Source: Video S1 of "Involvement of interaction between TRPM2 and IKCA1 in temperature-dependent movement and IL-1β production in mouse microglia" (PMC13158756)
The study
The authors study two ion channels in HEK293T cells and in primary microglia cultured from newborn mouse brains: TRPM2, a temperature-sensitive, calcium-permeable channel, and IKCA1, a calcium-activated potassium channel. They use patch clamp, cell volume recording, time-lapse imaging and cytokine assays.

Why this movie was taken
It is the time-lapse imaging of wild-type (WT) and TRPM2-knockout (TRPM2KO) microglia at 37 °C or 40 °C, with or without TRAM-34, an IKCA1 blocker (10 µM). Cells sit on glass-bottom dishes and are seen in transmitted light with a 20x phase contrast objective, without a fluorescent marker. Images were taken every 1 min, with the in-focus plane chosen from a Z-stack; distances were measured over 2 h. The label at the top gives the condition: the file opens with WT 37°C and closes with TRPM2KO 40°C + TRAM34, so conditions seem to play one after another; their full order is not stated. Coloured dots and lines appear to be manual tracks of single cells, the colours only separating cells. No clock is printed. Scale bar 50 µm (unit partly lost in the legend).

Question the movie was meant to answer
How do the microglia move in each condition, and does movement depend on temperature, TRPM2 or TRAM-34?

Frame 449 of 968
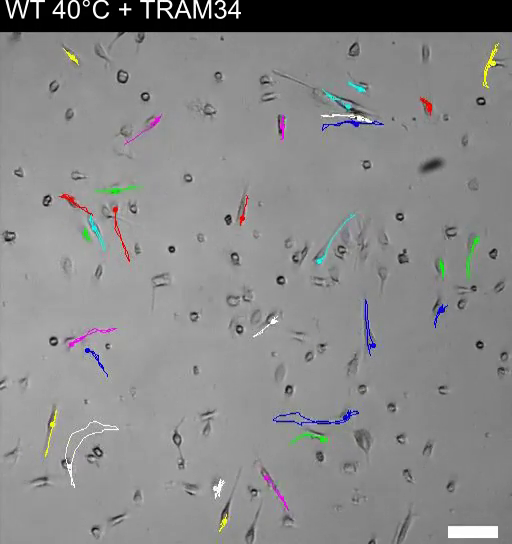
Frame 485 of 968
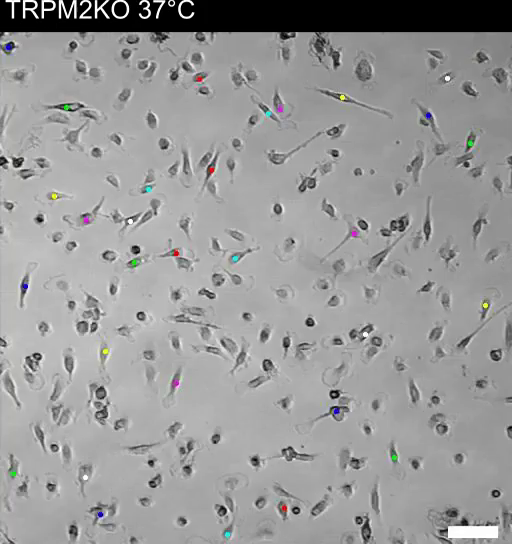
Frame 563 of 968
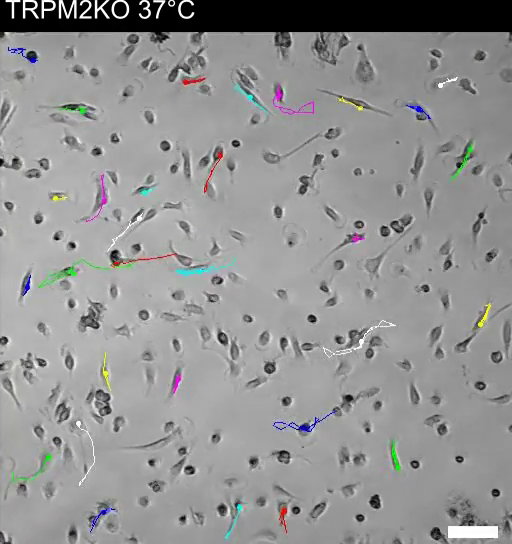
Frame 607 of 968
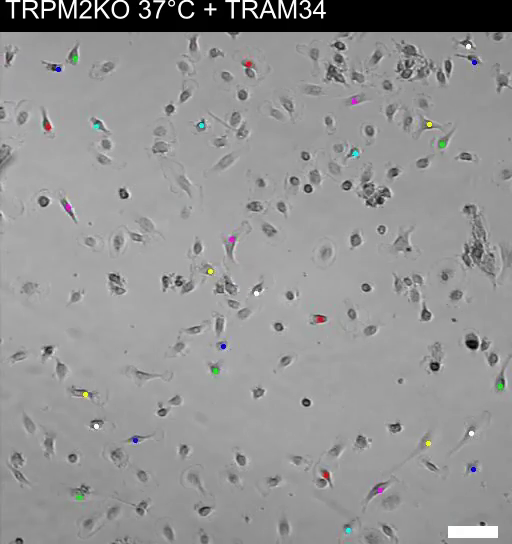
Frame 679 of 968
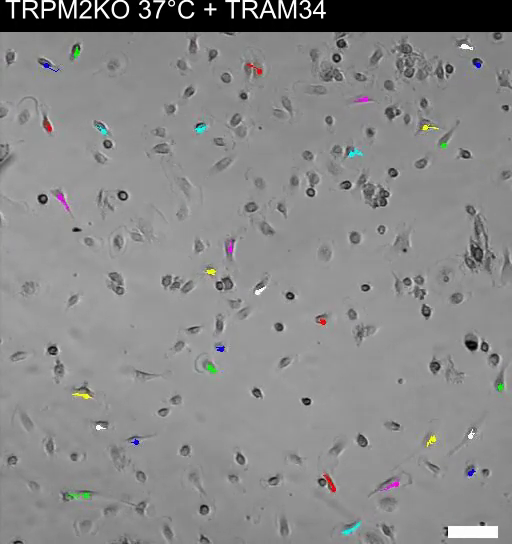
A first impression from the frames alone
Three knockout cells move one after another along one corridor, each into a neighbour's former place. Seen: three tracked cells start in a nearly horizontal row and all travel the same way, each roughly 50-60 µm. The rearmost goes first and by frame 497 is near the middle cell's starting place, while the other two have barely moved. By 525 the front cell has left, and by 553 the middle cell is near the front cell's old place. The notes describe individual runs and mixed headings, not this shared file. Inference: contact or a released signal such as ATP may pass motility from cell to cell, or the cells may follow a deposited trail, a groove or a common attractant. Such a relay would not need TRPM2. Three cells in a row could also be chance.

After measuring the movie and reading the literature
Three microglia in a row: no relay shown
Three neighbouring knockout microglia did set off one after another the same way along a row, but only one truly crossed a neighbour's old place, all three turned back, and across 240 tracked cells neither moving into vacated spots nor starting after a neighbour arrives was commoner than chance.

The tests that would settle a relay, purinergic block and inspection of the glass, cannot be run on this movie, so cause is untested. The two tests that could be run, entry into vacated places and starting after a neighbour arrives, came out at chance.

In the TRPM2-knockout field at 37 °C, three of three tracked neighbours first move left along a row. By eye the rear cell (cyan) runs at once, red from about frame 493 and green from 501-505. Measured onsets are 4, 16 and 18 min at a 12 µm threshold, but not ordered at 8 µm. Only one of the two claimed takeovers happens: red crosses green's start, while cyan stops 18 µm beside red's, next to an untracked cell that itself pivots over it. The first reader stopped early: all three then reverse, as did 9 of 17 KO37 cells that moved over 25 µm. Drift is negligible.

Across 240 tracks in eight fields, cells enter a neighbour's vacated start 21 times against 17.0 when tracks are shuffled (P 0.16). Resting cells start within 10 min of a mover's arrival in 7 of 16 cases, against 6.9 expected. Neighbours share no direction. Seven of eight bystanders in the corridor stay within 8 µm.

Some results go the other way. Plain shuffling gives fewer file-shaped pairs (4.1 against 11) and almost never this ordered triplet (P 0.007-0.015 at 12-20 µm; the triplet is the only one in eight fields). Rear cells start first in 8 of 11 pairs at 12 µm, 6 of 11 at 8 µm. When each track keeps its axis and only its sense is flipped, the file excess disappears (11 vs 9.6) and the ordered triplet is ordinary (P 0.12-0.24); rear-first at 12 µm stays borderline (P 0.06). The file definition came after seeing the triplet. Tracks within 70 µm do share an axis (109 pairs, P 0.002; 0.03 by whole track), perhaps from packing or texture, which is inference.

Power is limited: ten planted takeovers are found in 72% of trials, five in 27%. So a single contact-triggered start cannot be excluded. Its best evidence is that cyan's front arrives near red as red starts, and red's lamella near green as green starts; but red's and green's processes already faced each other at frame 485.

The paper plots only path length (Fig. 6) and its text and supplement read here do not discuss following. The nearest opened paper, from the same group, calls microglial motility random. Verdict: a real but selectively described triplet; no relay shown.

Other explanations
1) Contact-triggered start (about 15%). For: cyan's thin front is near the red pair at 489-493 as red starts; red's lamella is near green's rear at 497-501 just before green leaves; ordered triplet rare under plain shuffling. Against: arrival-then-start is at chance over the movie, 7 of 16 vs 6.9, and below it at 8 µm, 2 of 9 vs 5.8; red and green already had processes facing each other at frame 485; the cell beside which cyan stopped only pivoted. One example.
2) Deposited trail (about 5%). For: red crosses green's old site, and the pivoting cell ends over red's. Against: cyan is 18 µm off; takeovers at chance. Trails laid before frame 1 cannot be seen.
3) Groove or texture guiding all three (about 4%; could also cause the shared axis). No line in early frames or median image, but drawn tracks cover part of the corridor. No field-wide axis in KO37 (R 0.19, p 0.42).
4) Diffusible relay such as ATP (about 4%). Not testable without drugs; 7 of 8 bystanders stay within 8 µm.
5) Shared attractant (about 2%). 3 of 3 reverse; no polar correlation.
6) Drift or splice: excluded (at most 0.4 px; one condition, frames 485-605).

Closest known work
Nearest opened: PMC8092382 (passages), same laboratory and assay; microglia show random motility with fan-shaped body and elastic tail, and TRPM2-KO cells move less. Same cells, method and drawn tracks; the passages report no neighbour analysis. What would be left as new is only the shared axis of neighbours within 70 µm.
PMC6705860 (passages): single cultured microglia crawl in zigzag runs and turns; no neighbour effects in those passages.
PMC8257581 (passages): MDCK cells leave footprints and run back and forth on visited ground. Similar reversals; differs in cell type, printed lines and a direct footprint test.
Search abstracts only, not opened: PMC4398973 (hemocyte contact repulsion), PMC10431708 (fibroblast tracks guide cancer cells), PMC10198726 (neural crest leader matrix), PMC3642071 (Dictyostelium relay). No microglial motility relay turned up in seven searches.

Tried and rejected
First tracker missed reversals, replaced; it still quantises slow moves to several µm, which makes onset order threshold-dependent. Rejected: drift, visible groove, field-wide axis, polar alignment, takeovers and arrival-then-start above chance. Corrected from my first draft: 'rear-first in half of pairs' held only at 8 µm (8 of 11 at 12 µm), and the ordered triplet does exceed plain shuffling. Start-time similarity of neighbours is not significant (summed difference 732 vs 854, P 0.095). Positive control run: planted takeovers. Not run, impossible here: drug block, substrate inspection, tracking of every unmarked cell.

